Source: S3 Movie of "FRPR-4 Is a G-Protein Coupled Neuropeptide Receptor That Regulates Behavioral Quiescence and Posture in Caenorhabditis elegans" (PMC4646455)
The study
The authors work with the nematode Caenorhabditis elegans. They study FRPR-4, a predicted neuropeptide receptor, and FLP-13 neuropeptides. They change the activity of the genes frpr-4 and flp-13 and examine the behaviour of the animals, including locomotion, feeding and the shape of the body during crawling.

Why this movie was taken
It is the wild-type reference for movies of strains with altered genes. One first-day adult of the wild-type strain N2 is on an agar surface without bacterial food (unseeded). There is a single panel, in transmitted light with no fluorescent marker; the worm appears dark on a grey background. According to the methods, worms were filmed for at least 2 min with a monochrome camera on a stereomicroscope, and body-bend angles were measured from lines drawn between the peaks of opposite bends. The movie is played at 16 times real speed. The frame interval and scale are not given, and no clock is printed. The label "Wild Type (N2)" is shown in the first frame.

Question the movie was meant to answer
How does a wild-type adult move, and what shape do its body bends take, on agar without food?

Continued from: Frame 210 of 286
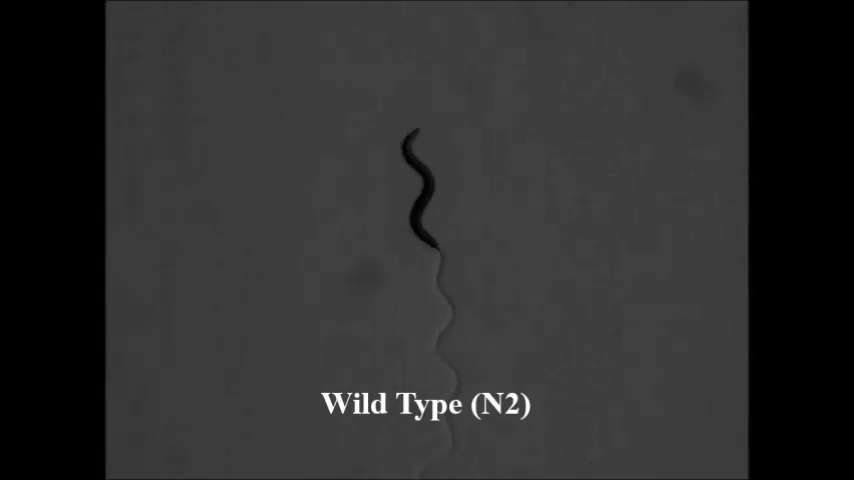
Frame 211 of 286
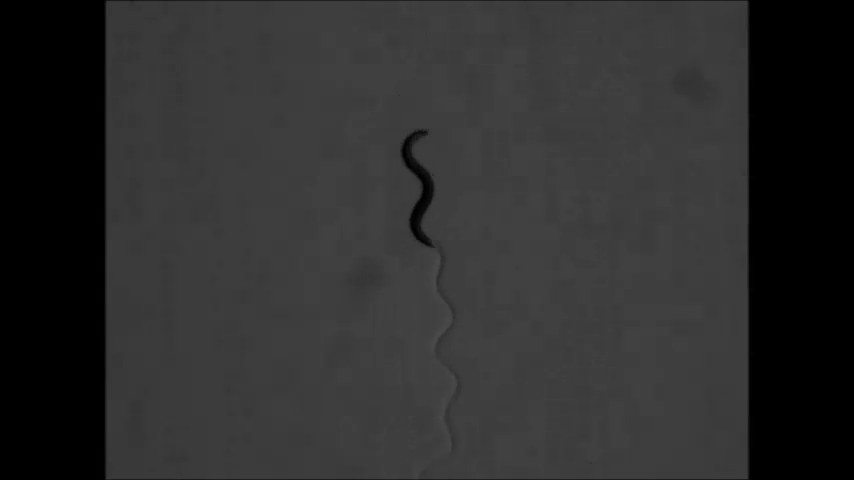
The worm drives its inward head swing further while the rest of the body follows the path already set. The nose tip, which had just flipped inward, now points almost across the course, and the bend behind it tightens into a rounded hook. More of the head has joined the turn, so inner-side contraction has probably spread from the foremost muscles into those behind, extending the tip-first sequence seen in earlier half-cycles. In other work, nerve-ring motor neurons supply these muscles.

The groove and the body's midbody and rear bends shift together, so this displacement is plate movement and the bends stay nearly fixed on the agar. Relative to the groove, the tail advances by roughly 7% of the head-to-tail distance, fitting a small fraction of a nine-frame cycle with little slip. The nose moves mainly sideways. There is no reversal, and one step cannot show whether this reach will steer the worm inward or be offset by the return swing.

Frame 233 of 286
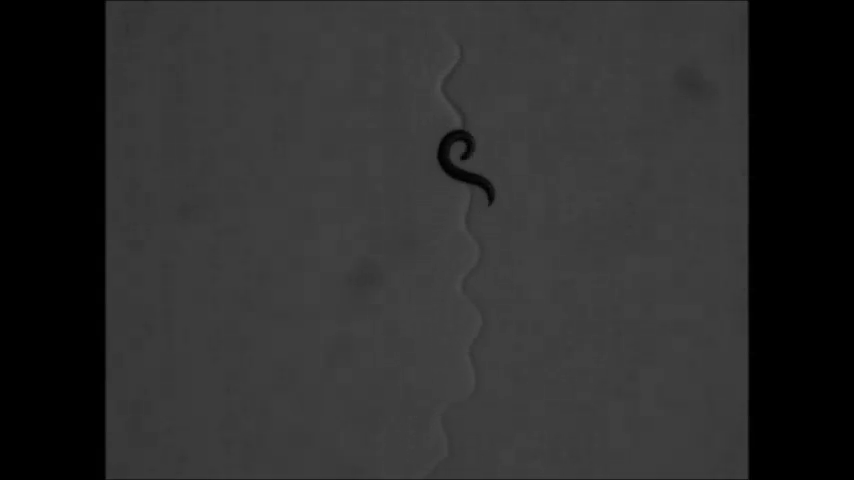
The worm breaks its long forward run with the first clear reversal, then throws its head into a tight curl. Forward crawling slows by frame 218 and turns into backing at about frame 219–220. The retreat lasts about ten frames and leaves a growing length of empty groove ahead of the nose, roughly three-quarters of the head-to-tail distance. It is somewhat faster per frame than the forward run was. The tail now leads, and it swings out of the old groove almost at right angles. That sharp rear bend then passes toward midbody, so bends now travel from tail to head. During the retreat the head makes no wide swings.

In other work, AVA-type command interneurons and A-type motor neurons drive backward crawling (PMC6173582), so control has probably switched from the forward to the reverse circuit. By frame 230 the body is sliding forward again. The head meanwhile curls deeply toward the inner side of the earlier corner, probably beginning an omega turn. Such turns are usually ventral and involve SMD and RIV neurons in other work. This may be spontaneous search behaviour or a response to an unseen cue. The final heading is still undecided, but wild-type bend depth clearly extends beyond that of ordinary crawling.

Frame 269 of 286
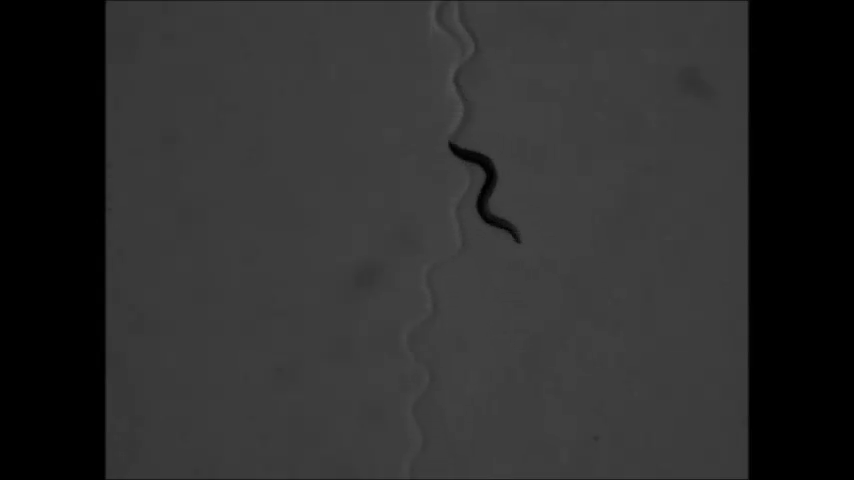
The worm completes its coil and resumes forward crawling almost exactly opposite to its earlier heading, so the reversal and coil have acted as one reorientation of about 180°. The head touches its own body by frame 234, slides along the rear body, crosses it near the tail at about frames 238–239, and is free by frame 240. By frame 245 the head follows the old groove while the tail is still rounding the bend, and the loop remains pressed into the agar. In other work, self-touching coils include omega turns and tighter delta turns that overturn the animal (PMC5030097). This half-turn fits an omega turn, although the ventral side cannot be identified. With one-sided neck contraction ending as the bend travels tailward, forward circuits have probably regained control.

By frame 251 the body again carries about one and three-quarter rounded waves, so the coil was a brief command rather than a lasting change in muscle tone. The worm briefly retraces its groove, then hooks away opposite to the coil, and by frame 269 its axis has veered about 35°. This shows that the old groove does not dictate its route. The tail gains roughly 0.35–0.4 head-to-tail distances per six frames once straightened out, close to the pre-reversal pace with low slip.

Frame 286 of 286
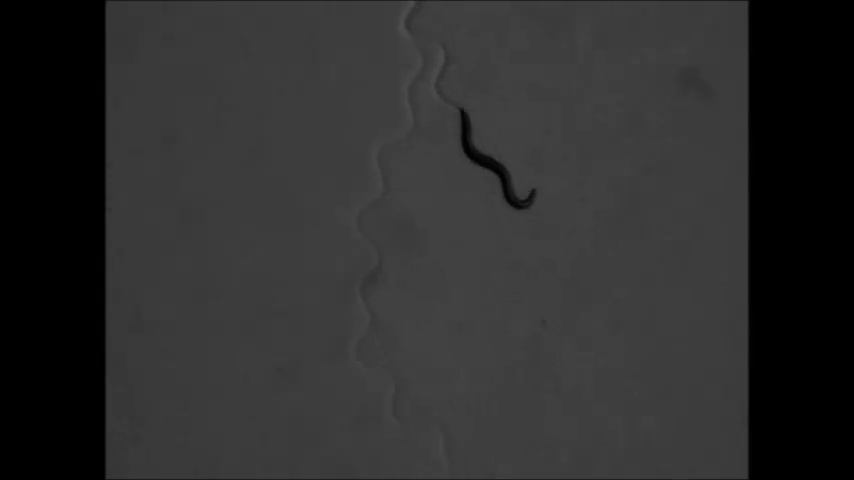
The worm keeps crawling forward on fresh agar and veers further from its old groove, so the omega turn has left the forward generator working normally. In two matched head phases about nine frames apart, the axis shifts roughly 10° toward the side it chose after the coil. Head swings toward that side probably outweigh the returns, through the same dorsal–ventral neck bias proposed for earlier turns.

The nose tip flips first and the head follows, twice at an interval of about ten frames. The tail gains about 0.9 head-to-tail distances in 17 frames, near half a body per cycle, so slip remains low and the pace is only slightly below that of most of the forward run. The final head hook is tight, but the movie ends before a return swing shows whether it steers the animal.

This wild-type adult thus mostly sustained forward waves of moderate, rounded bends, with one clear reversal and coil. That pattern is the reference for altered strains; it does not itself show what FRPR-4 or FLP-13 does.

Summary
This wild-type adult crawls by bending its body between dorsal and ventral muscle contraction. The head starts each bend, the body carries it tailward, and the agar groove turns it into thrust. In other work, B-type motor neurons are thought to relay the bend by sensing curvature (PMC6010301). Frame times are unknown, so timing is in frames. Through about frame 218 the worm crawls forward without visible reversal or full pause. It holds about one and three-quarter waves and gains about one wavelength per cycle, so slip is low. A head cycle usually takes about nine frames, but lengthens to 10–11 near frames 96–121 and shortens to 6–7 in the sharp corner (about 140–153), unless frame spacing is uneven. The worm steers by unequal head swings, veering gradually (frames 14–44), turning sharply (to frame 157) and veering slightly the other way (183–206). It backs up from about frame 219 to 229, then coils. The head touches the body by frame 234 and is free by frame 240, and the worm leaves almost opposite to its former heading. By frame 251 ordinary waves have returned, and they continue to frame 286, probably after control passed from forward to reverse circuits and back.

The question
The movie answers the question clearly in kind and partly in number. A wild-type adult without food mostly crawls forward in smooth, alternating, rounded bends of moderate depth. Measured at each bend peak between lines to the neighbouring opposite peaks, the bend angle is typically about 133°, mostly between 115° and 148°. Bends are tighter near the head (about 119°) and more open behind midbody (about 136°). Depth varies between cycles (65–121). Steering does not abolish the gait (121–157), and the single clear reversal and deep coil are brief (219–245). Speed and frequency in real units cannot be given without scale and frame interval. One animal also cannot show how much wild types vary, and without mutants the movie says nothing direct about FRPR-4 or FLP-13.

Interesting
1. The nose tip repeatedly reverses before the neck (frames 54–65, 206–211). Its lead is no longer than the travelling wave would give, so the simplest reading is one wave that starts at the nose. Separate nerve-ring control of the foremost muscles remains possible. Faster, closer filming with calcium imaging of head muscles, and silencing of SMD or RMD neurons, would test it.

2. The rear body reproduces the head's choices. Across the forward run, a deeper head reach is followed about ten frames later by a steeper limb near the tail (correlation about 0.9), although the swing shrinks from roughly 45° to 32°. This could reflect curvature copying between segments or passive guidance by the groove. The inheritance is clear, but the mechanism is open. Comparing it on agar of different stiffness, and while locally silencing midbody motor neurons, could separate these.

3. After the omega turn the worm veers opposite to its coil (251–286). This may be rebound in dorsal–ventral neck drive, a response to an unseen cue, or chance. Confidence is low, from one event. Scoring many turns in uniform surroundings, with ventral side identified and SMD activity imaged, would test it.

